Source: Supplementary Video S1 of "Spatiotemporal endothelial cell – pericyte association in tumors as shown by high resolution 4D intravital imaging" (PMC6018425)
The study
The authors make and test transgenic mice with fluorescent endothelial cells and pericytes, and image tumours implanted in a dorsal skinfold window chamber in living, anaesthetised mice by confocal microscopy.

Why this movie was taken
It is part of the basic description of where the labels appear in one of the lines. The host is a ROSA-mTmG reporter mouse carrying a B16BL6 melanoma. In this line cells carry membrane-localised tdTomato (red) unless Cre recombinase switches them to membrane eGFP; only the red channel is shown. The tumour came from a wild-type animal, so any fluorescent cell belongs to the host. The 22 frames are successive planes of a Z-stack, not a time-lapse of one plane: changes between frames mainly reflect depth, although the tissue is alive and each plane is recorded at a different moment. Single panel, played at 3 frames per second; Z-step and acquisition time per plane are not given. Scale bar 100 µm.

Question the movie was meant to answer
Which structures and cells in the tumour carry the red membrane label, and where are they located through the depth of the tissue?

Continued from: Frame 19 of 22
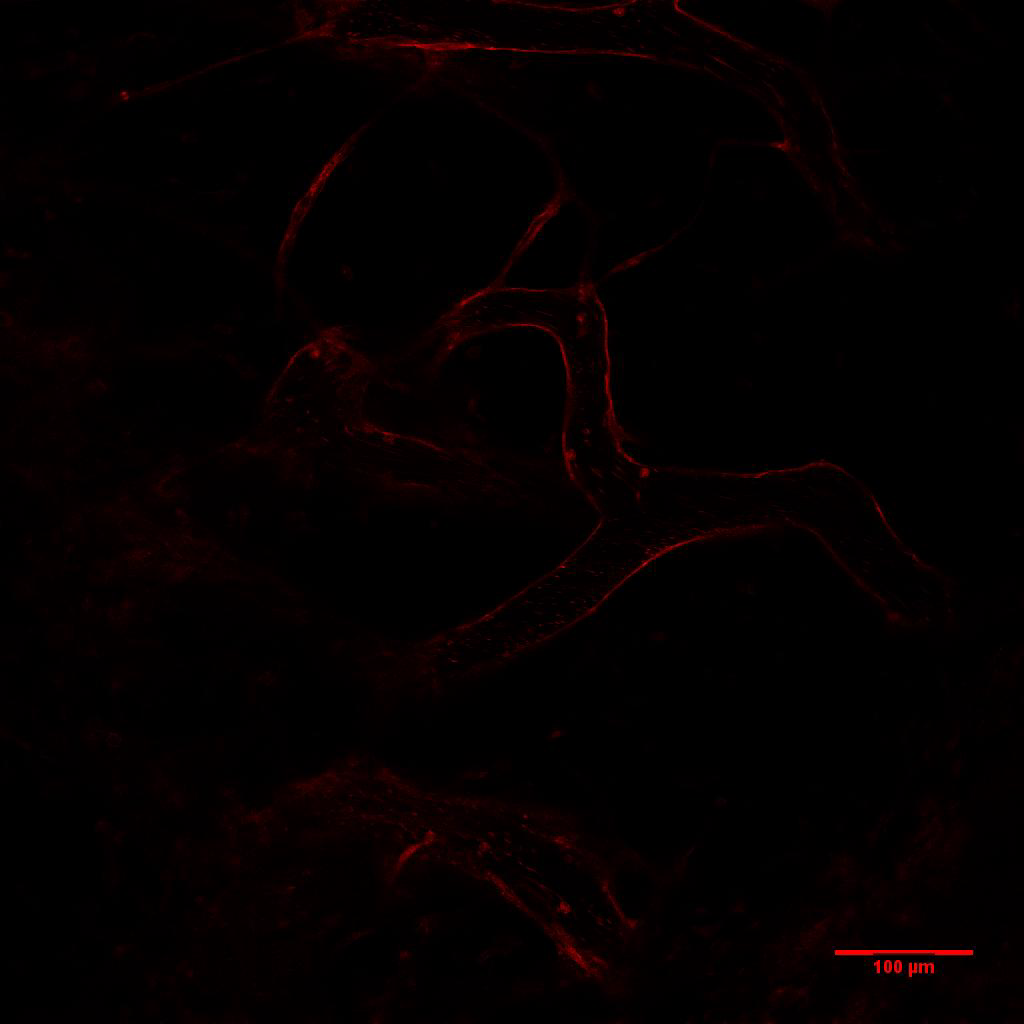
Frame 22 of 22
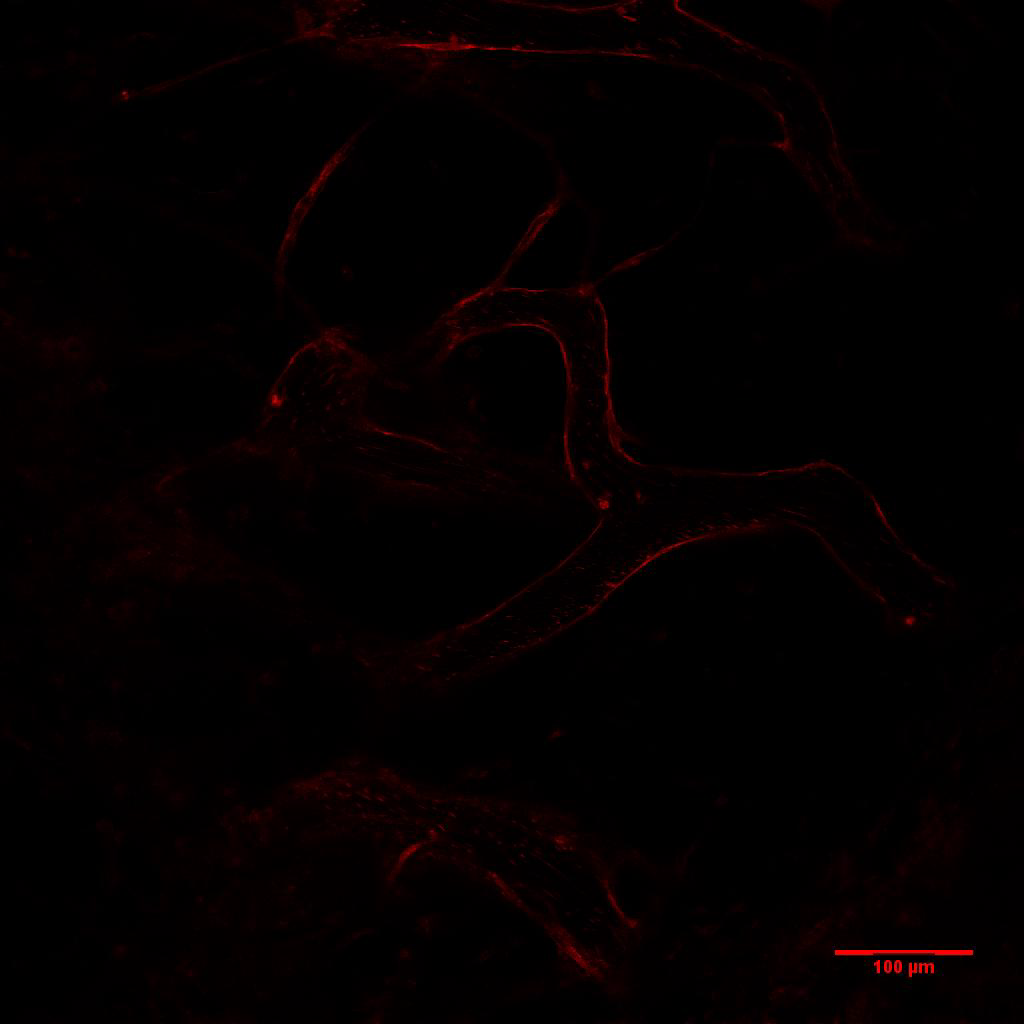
Leukocyte retention in these vessels is temporary. The left vessel's resting cell is still at its wall in the first of these planes, its eighth in a row after moving only about 5 µm, and has gone in the next, while the wall beside it stays sharp. It has therefore probably detached rather than been lost to a change of focus. In the lowest vessel the held cell fades among smaller bodies and is absent in this plane; the labelled body at the end of the curved wall remains, so it is either still held or part of the wall. The upper vessel's far-wall site stays occupied, but with a small jump and a return of brightness, so a fresh cell may have replaced the first.

Blood cells still arrive in bursts elsewhere. The main stem loses its cells at once, then a rounded cell touches its inner bend for one plane. A bright cluster farther along the left vessel's wall also vanishes after one plane, and a single cell now sits on that vessel's curved wall. Others lie at the branch-point corner and the far end of the right arm, supporting brief slowing there, while the small body persists.

The host label therefore marks vessel walls, narrow branches, stromal cells and blood cells, with the melanoma between them apparently unlabelled. Because the main vessel's width changes by less than a tenth, this stack samples limited depth. Perfusion of the narrow branches remains unproven, and one channel cannot separate endothelium from pericytes.

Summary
The melanoma is supplied by host-built vessels, whose wall cells carry membrane tdTomato while the tissue between them stays largely dark. Frames are the only clock, since the acquisition time per plane is unknown. In frame 1, wide branching vessels, the main one about 30–45 µm across, connect to much narrower branches, with hazy stroma at the flanks. Through frame 22 the main vessel's width changes by less than a tenth, so the stack probably covers limited depth. Fixed tissue fades to about a fifth of its first brightness, whereas blood cells arriving as late as frame 21 can be nearly as bright as those in frame 1. Bleaching of stationary cells therefore explains most of the fading; some narrow branches dim far more than others, so depth contributes locally.

Inside the wide vessels, rounded labelled cells about 7 µm across, probably leukocytes, change from plane to plane, so these vessels are probably perfused. Smaller reshuffling specks are probably platelets, while red cells, almost unlabelled in this reporter [PMC8037568], would leave the lumen dark. Most rounded cells are gone by the next plane. A few stay: one in the lowest vessel in frames 8–14, a second there from frame 14 to about 20, one on the left vessel's wall in frames 13–20, and one in the upper vessel in frames 17–19. All of these have left or can no longer be followed as single cells by frame 22.

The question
Largely, for where the label lies; weakly, for depth. The label marks vessel walls, narrow branches, scattered stromal cells and cells within the lumens. Walls and branches are clearest in frames 1–4; stroma is strongest at the flanks in frame 1; blood cells show well in frames 4, 10, 14 and 21. The dark tissue between vessels is consistent with unlabelled melanoma, but no tumour marker confirms this. Identity rests on shape and position, and one channel cannot separate endothelium from pericytes or name the stromal cells. Distribution through depth is answered weakly, because the same vessels remain in view throughout, the Z-step is unknown and bleaching hides any true change in label with depth.

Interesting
Rounded cells rest in at least three vessels (frames 8–20) while neighbours pass within one plane. The three longest-held cells, in the lowest and left vessels, creep about 5–6 µm or less and dim steadily, as a single bleaching cell would, so I am fairly confident that each is one held cell. Adhesion to locally activated endothelium would explain this, and would be notable because angiogenic tumour endothelium is known to interfere with leukocyte adhesion [PMC10119234]. Slow flow is the alternative, since tumour flow can be stationary or reverse [PMC8517006], but passing neighbours argue against general stagnation. Single-plane time-lapse with leukocyte labelling, then ICAM-1 or VCAM-1 blockade, would test it.

Cells recur at the right arm's far end (frames 4, 6, 7, 9, 14–18, 22) and near the branch point (frames 6, 10, 22). Vessel geometry may slow them there, or the far end may simply turn out of the plane. Confidence is low to moderate; fast line scans with a plasma tracer would measure local flow.

Narrow branches never show a clear passing cell. They could be sprouts, regressing segments or capillaries too narrow or too quick to reveal cells. The absence is fairly secure at this sampling, but lack of perfusion is not. Injected fluorescent dextran would test for flow, and collagen IV with endothelial staining could identify empty basement-membrane sleeves.

